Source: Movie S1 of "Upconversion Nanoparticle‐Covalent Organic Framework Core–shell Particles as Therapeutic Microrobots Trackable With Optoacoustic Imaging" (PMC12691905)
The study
The authors make particles about 0.4 µm wide, with several silica-coated upconversion nanoparticles (UCNPs) inside a porous covalent organic framework (COF) shell. They test them as contrast agents for multispectral optoacoustic tomography (MSOT), as drug carriers and, with a magnetic coating, as steerable microrobots.

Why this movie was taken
It is the in vivo brain imaging test of the plain, non-magnetic particles. A live anaesthetised mouse (apparently a Foxn1nu nude mouse) is imaged in 3D through intact scalp and skull, with near-infrared laser pulses and a spherical ultrasound array. The particles (200 µL, 500 µg/mL) are given as a bolus into the tail vein. There is no fluorescent label: brightness is optoacoustic signal from light-absorbing material, including blood and particles; the colour scale appears to run from dark purple (low) to yellow (high). A title card opens the movie; the last frame shows yz-view (left) and xz-view (right), marked "Real-time". The paper also mentions an xy-view. No clock or scale bar is visible in the frames seen; the injection moment and frame interval are not known.

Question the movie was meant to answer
Does the optoacoustic signal in the brain vasculature change after particle injection, and if so where, when and for how long?

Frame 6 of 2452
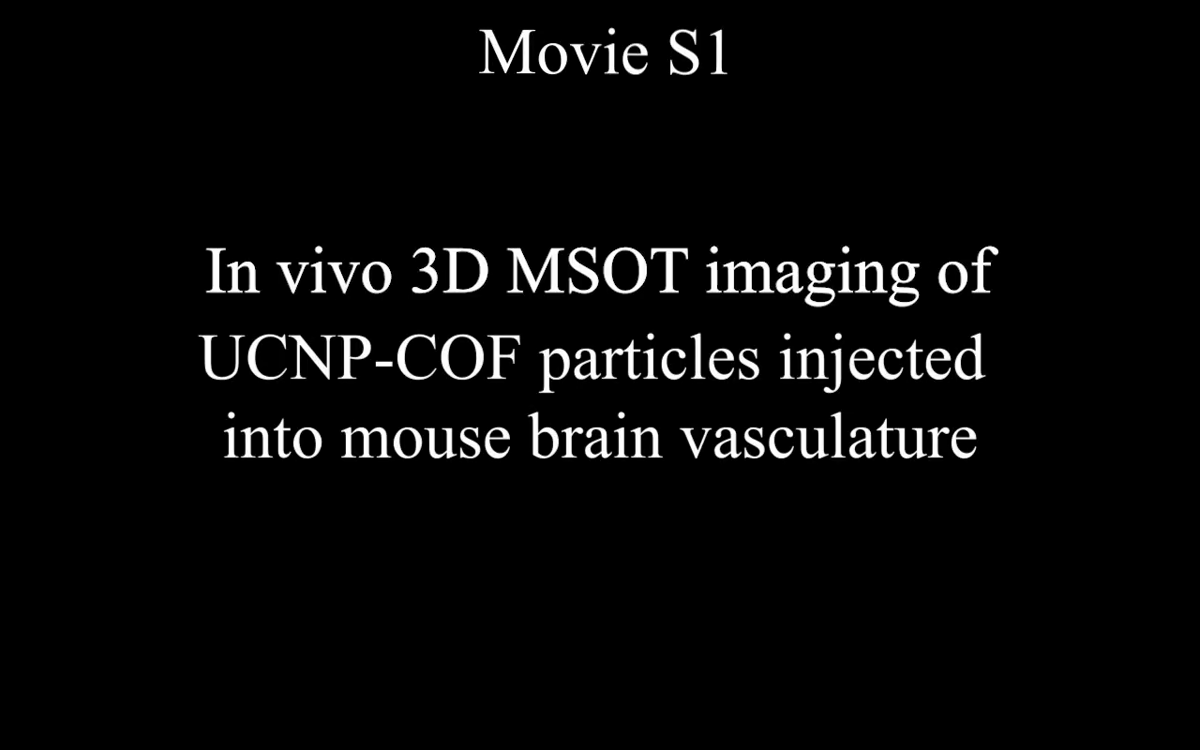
The system is the blood circulation of an anaesthetised mouse's brain, viewed through intact scalp and skull. Arteries feed a dense capillary bed, and cortical veins drain into large dural sinuses such as the superior sagittal sinus along the midline. Haemoglobin in red cells absorbs near-infrared pulses, warms and expands slightly, and emits ultrasound, so blood-filled vessels should give signal even before injection.

A tail-vein bolus must pass through the right heart, lungs and left heart before reaching the brain, which in mice usually takes seconds. The 100 µg dose would mix into roughly 2 mL of blood, to about 50 µg/mL. Single 0.4 µm particles should pass through capillaries several micrometres wide, while the tight endothelium of the blood-brain barrier should keep most of them inside vessels. In other studies, liver and spleen macrophages clear particles of this size from blood, often within minutes. The experiment therefore asks whether particle absorption adds to that of blood, and for how long; changes in blood volume, oxygenation or head position could also alter the signal.

This frame holds only the title card, which names particles injected into the brain vasculature. It shows no tissue, so the vessels' baseline and the injection state remain unknown.

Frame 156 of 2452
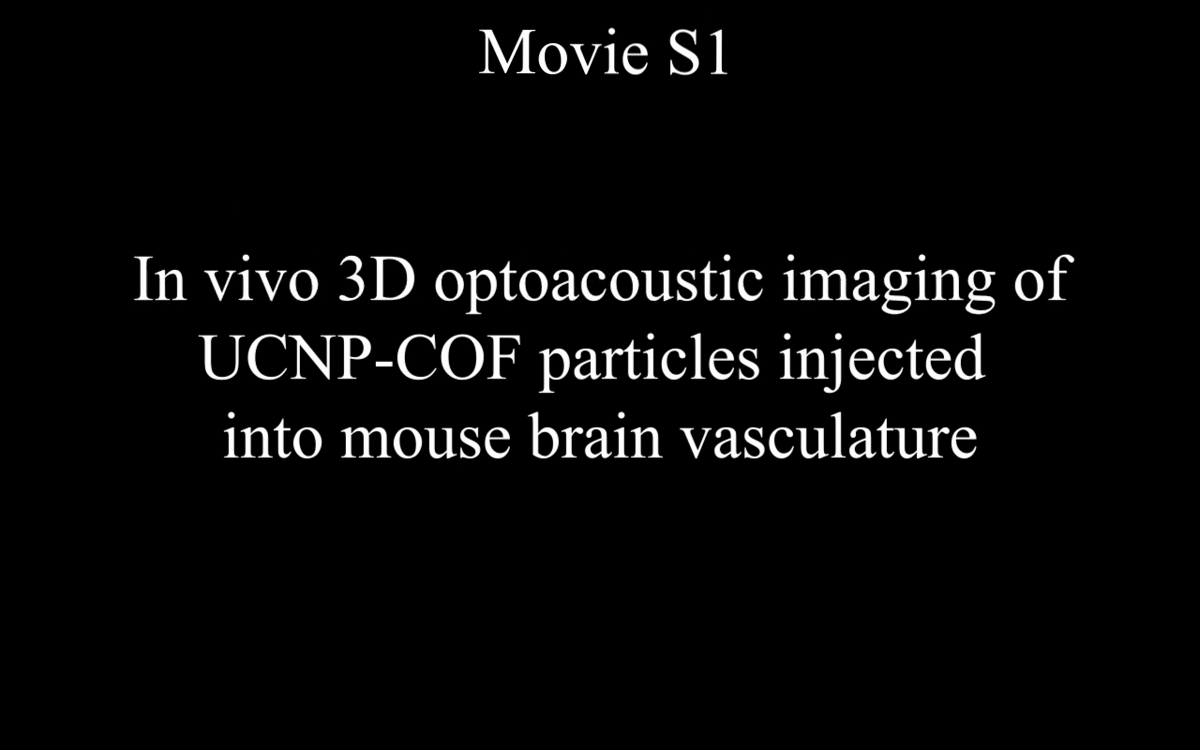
The brain circulation is still out of view, so nothing can be said yet about baseline blood signal, bolus arrival or particle clearance; these frames hold only title text and should not be counted as time in the animal.

The title's wording has changed from "MSOT" to the broader "optoacoustic imaging", which matters for how the vessels should be read later. Oxygenated and deoxygenated haemoglobin and the particles each absorb differently across near-infrared wavelengths, and multispectral unmixing uses those differences to tell them apart. If the coming views instead show total absorption at one wavelength, which the new wording allows but does not prove, red cells and particles would add into the same signal. Particle arrival would then have to be inferred from a rise above each vessel's own pre-injection level, ideally in an order that follows blood flow.

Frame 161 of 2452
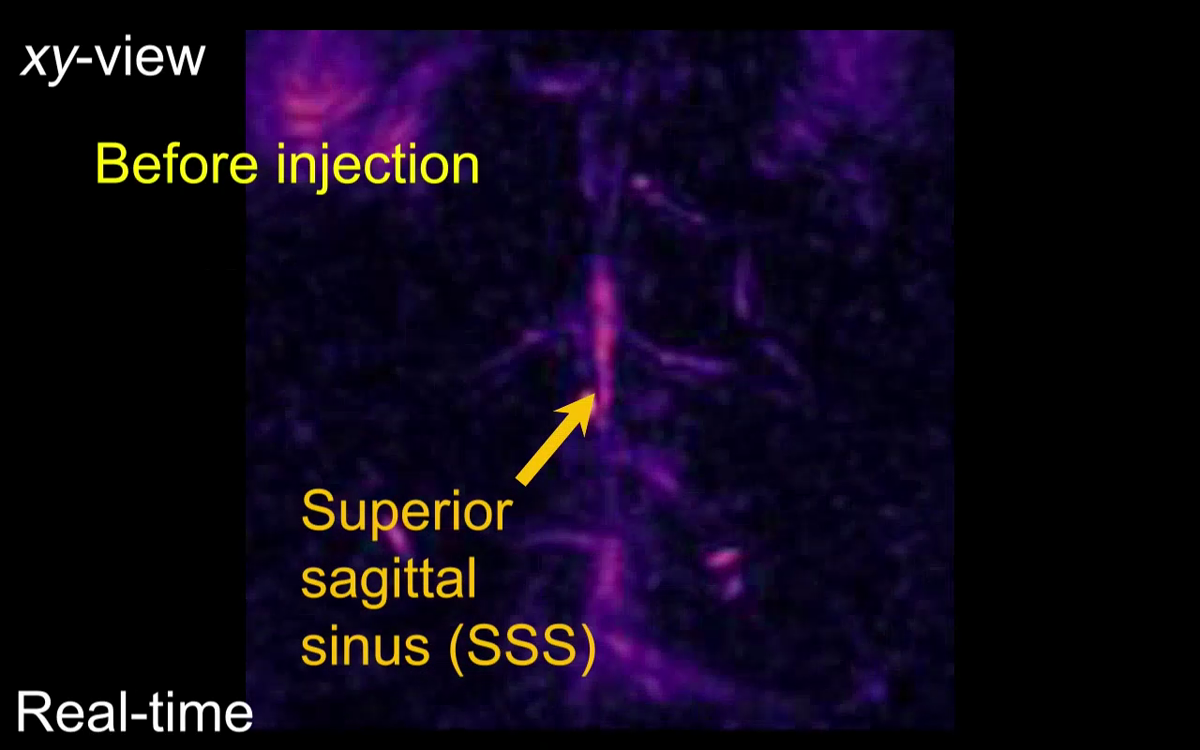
The resting brain is carrying its own blood, and haemoglobin in red cells is probably the main source of the signal in this first view, labelled "Before injection". The superior sagittal sinus collects venous blood along the midline and stands out because it holds a large, dense pool of red cells. Thinner vessels reach it from both sides, as expected for cortical veins draining into it. Farther along, the midline signal spreads to one side, possibly toward a transverse sinus; diffuse patches at the opposite end may be blood-rich tissue near the eyes.

The sinus looks patchy, but this need not mean interrupted flow: vessel depth, uneven light and skull distortion could weaken parts of it. The cortex between vessels stays dark, probably because its capillaries are too fine to resolve and hold little blood per volume. This moderate sinus signal is the particle-free reference; the cut from the title says nothing about change over time.

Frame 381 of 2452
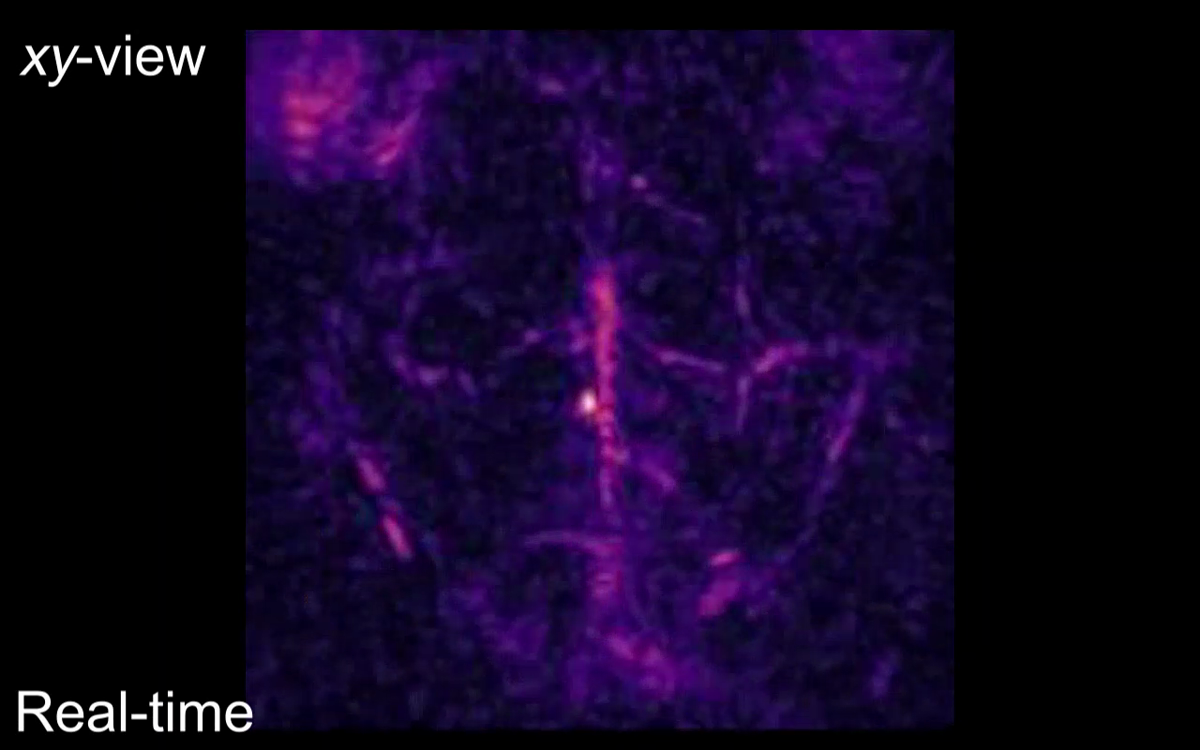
The brain circulation begins to change at the very end of this interval, possibly as the first particles arrive. Through the pre-injection period the sinus and its tributaries hold a nearly steady haemoglobin signal. Their brief dips coincide with a compact spot, once ringed by concentric circles, that flashes at one fixed point on the midline; a detector disturbance that resets the display scale explains this better than a breath.

Once the "Before injection" label has gone, long vessels appear on both flanks of the brain within a few frames, with a branching vessel lateral to the sinus, while the anterior sinus does not brighten. Their lateral, paired course would suit branches of the middle cerebral arteries, which injected particles should reach before any vein, but their identity is a guess. Vessels already visible keep their places, which argues against a large head shift.

An intense spot now shows beside the sinus, exactly where the arrow tip had been and where a glow had flickered at its edge. A fixed absorber that the arrow was hiding is likelier than a newly arrived particle cluster.

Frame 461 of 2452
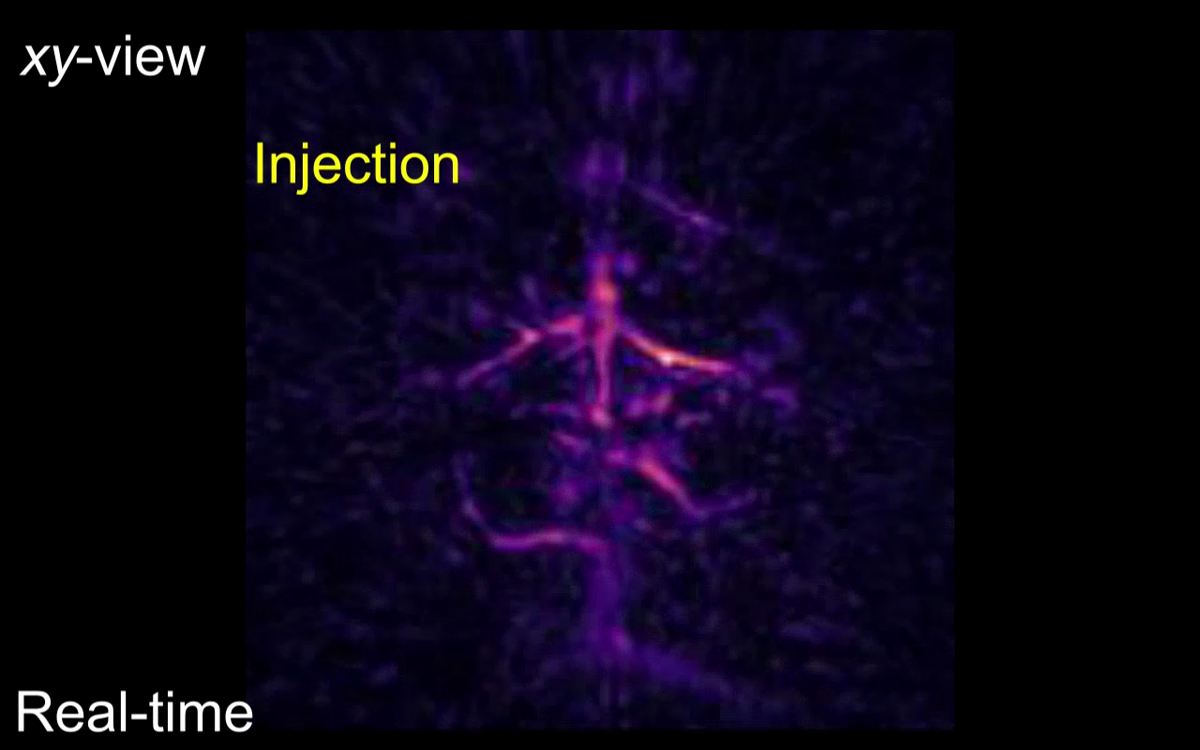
The injected bolus is probably making its first pass, because the vessels light up in the order blood flows. "Injection" appears early in this interval. A beaded midline line, the flank vessels and the lateral branches are strongest first and then fade. The paired veins joining the anterior sinus follow about 40 frames later, brightening toward the midline, and become the strongest vessels in view, while a vein farther back rises more slowly. The sinus itself is still no stronger than before injection.

Early flank and deep midline vessels would be arteries, probably middle and anterior cerebral branches, feeding cortex that drains through these veins. From above, the beaded line cannot be separated from the sinus; its place in the sequence suggests a vessel beneath it, and its regular beading is probably a reconstruction effect.

Each frame seems scaled to its own brightest point, so fading of the flank vessels and of the patches near the eyes may partly be rescaling. The order of vessels within the frames does not depend on that scale. A head shift explains it less well, since the sinus and veins keep their positions.

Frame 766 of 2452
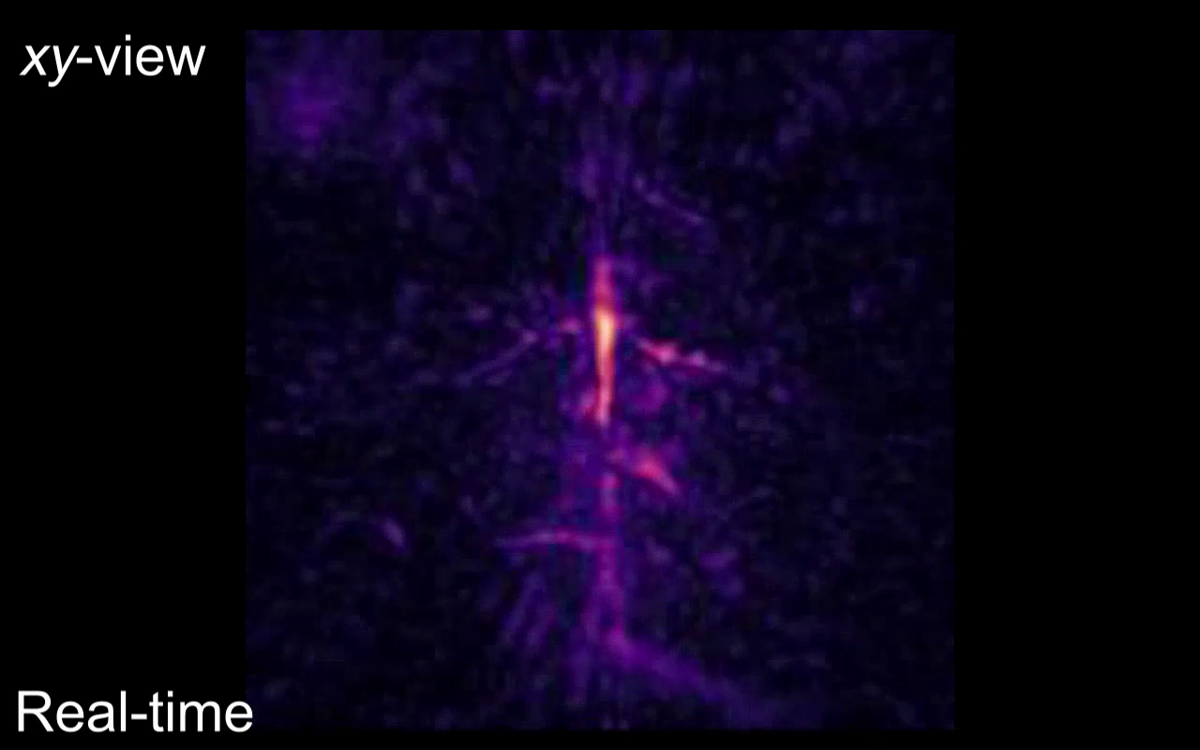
The venous outflow now dominates: absorber that had brightened the cortical veins probably collects in the superior sagittal sinus. The anterior sinus rises steeply while the paired tributaries are still strong, reaching half its gain roughly 60-80 frames after they did. The posterior vein and an oblique vessel beside the midline peak after the anterior veins, then all of them fall as the sinus stays high. Relative to the anterior vein, the sinus goes from weaker to more than twice as strong. Vein first, sinus second continues the earlier sequence and is what a first pass should look like; the vessels' fixed positions make head movement a weaker explanation.

Because each frame is scaled to its brightest point, now the sinus, part of the other vessels' fall is rescaling. The veins never drop to their pre-injection strength relative to the background, so some particles probably keep recirculating.

After the "Injection" label goes, the veins regain a little. The patch near one eye also returns where it lay before injection, probably because the sinus no longer outshines everything by as much, rather than because particles reach new tissue.

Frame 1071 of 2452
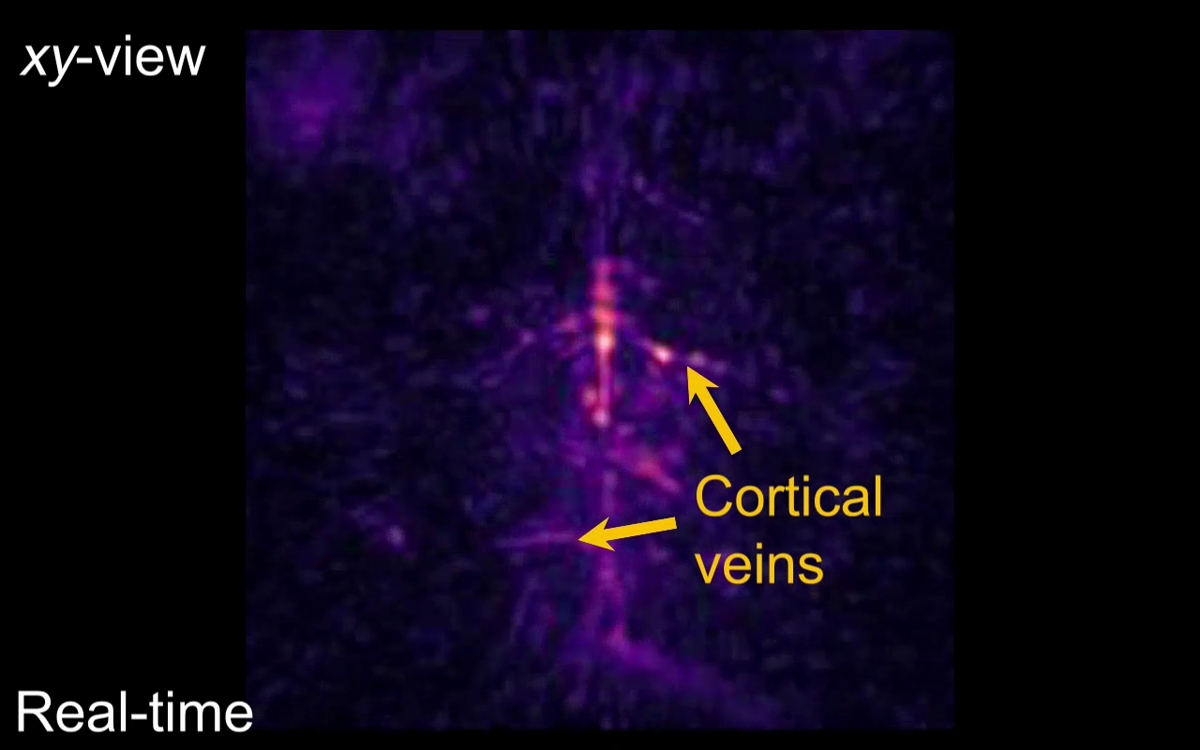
The sinus's advantage over its surroundings shrinks, as expected if the first concentrated bolus is diluting or clearing. The superior sagittal sinus looks nearly constant, but each frame is scaled to its brightest point; measured against the background, it falls from about 14 times to between 10 and 11 times, still above the roughly 7 times seen before injection. The veins feeding it, now identified by the authors as cortical veins, stay raised, which suits particles that are mixed and recirculating. The background is an imperfect reference, so the size of the decline is uncertain.

One anterior cortical vein brightens at a fixed spot near the sinus until it rivals and then outshines it. That same stretch was already the brightest part of the vein before injection and during its first brightening, so a bend, junction or wider segment is likelier than particles stuck to the wall. The posterior labelled vein fades only slightly.

The sinus's brief weakenings are short flickers. One coincides with a spot at the fixed midline point of the detector disturbances; the beaded look at the end involves no such clear spot and may be noise or breathing.

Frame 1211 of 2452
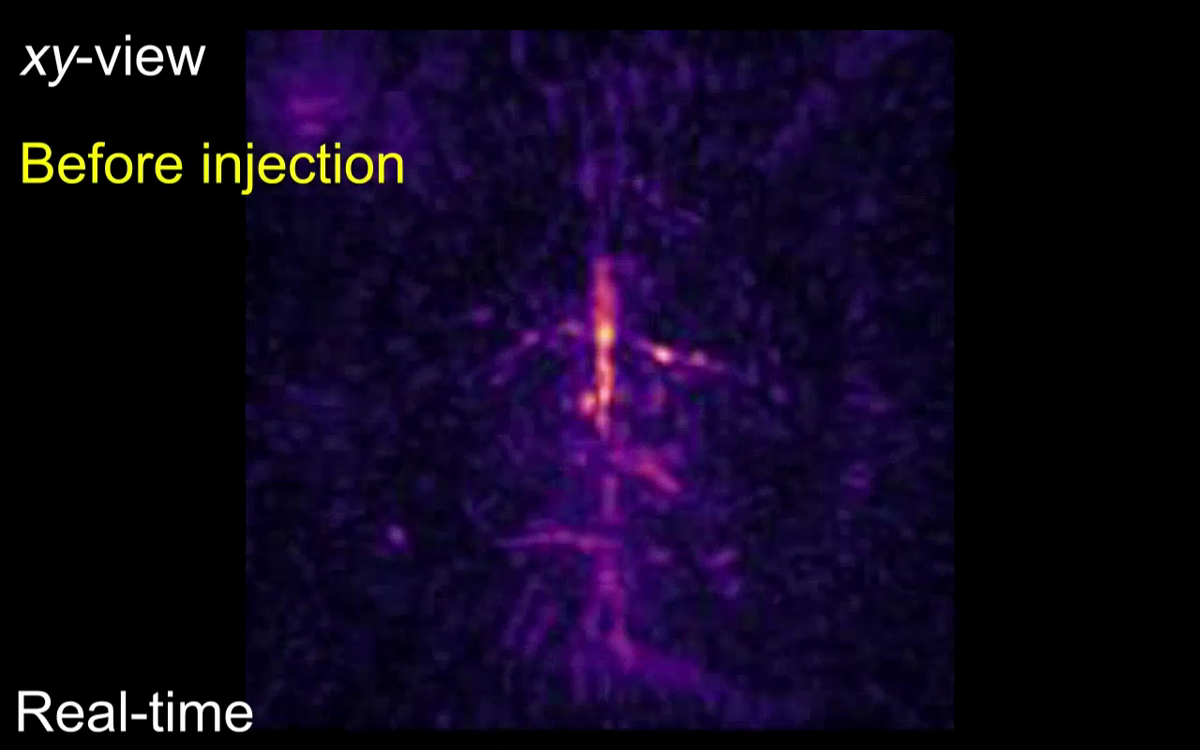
The venous drainage holds its raised signal through this interval. The superior sagittal sinus recovers from its beaded weakening within a few frames and then only flickers, staying near 10-11 times the background, while the cortical veins keep their strength relative to it. That quick reversal rules out sudden particle loss. A slow, uniform clearance could be missed, because each frame is scaled to its brightest point.

The anterior cortical vein keeps its bright spot in place, which favours a fixed feature of the vessel, such as a bend or junction. Its outer part, and the posterior cortical vein right to the midline, can be followed again mainly because the arrows covering them have gone.

"Before injection" reappears over this same vessel pattern, with a sinus well above the original baseline. The label probably introduces a replay or another view early; a return to particle-free blood is not visible.

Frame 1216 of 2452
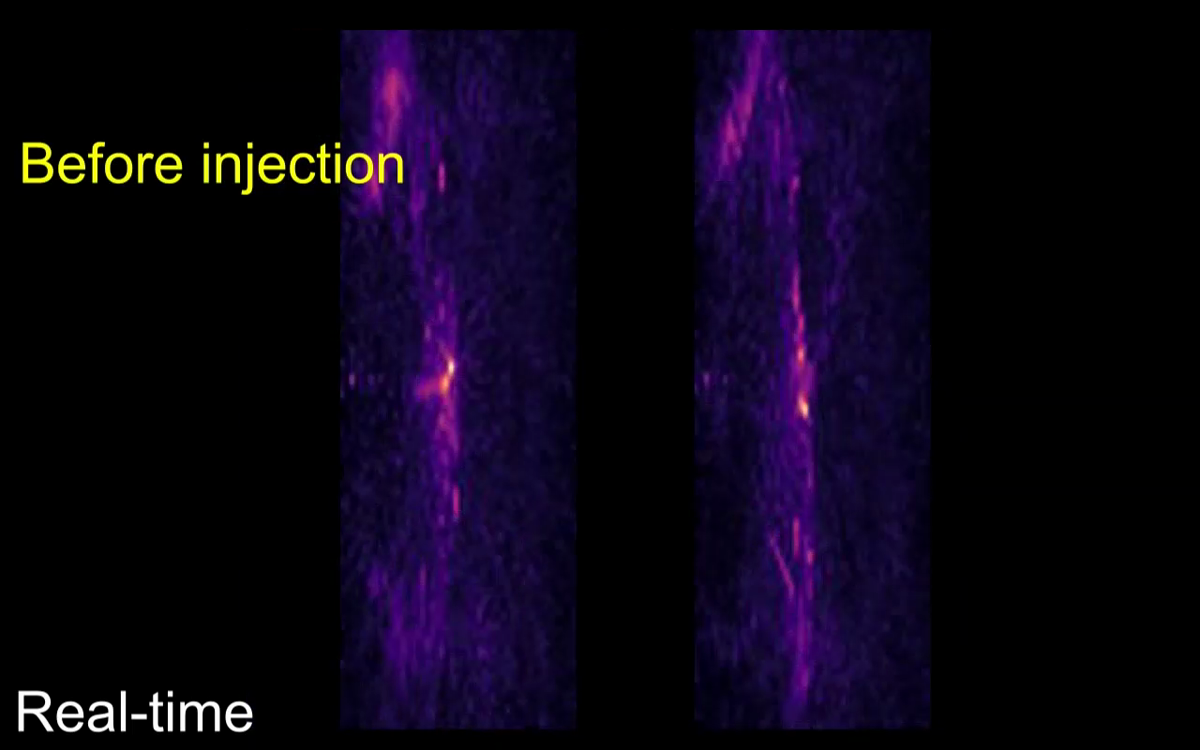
The movie returns to the pre-injection circulation, now seen from the side, so haemoglobin is again the presumed source. This change of view supports my guess that "Before injection" opened a replay; the bright vessels seen just as the label appeared need not be particle-free.

The detected blood vessels form a thin, gently arched sheet, as expected for the sinus and veins draining over the curved brain just under the skull. Matching positions with the earlier view, the right panel probably follows the sinus lengthwise as a patchy line, while the left cuts across the head. The brightest point in the cross-section lies just off the midline, where an intense spot sat beside the sinus from above, so it is probably that small absorber rather than the sinus itself. Deep brain vessels stay mostly undetected, probably because tissue and skull weaken light and ultrasound, so any particles there could be missed.

The glow far lateral to the anterior sinus seems to lie well off the sinus's level, down the head's slope, favouring tissue around the eye over cortex. These views can now test whether injection shifts the sheet in depth.

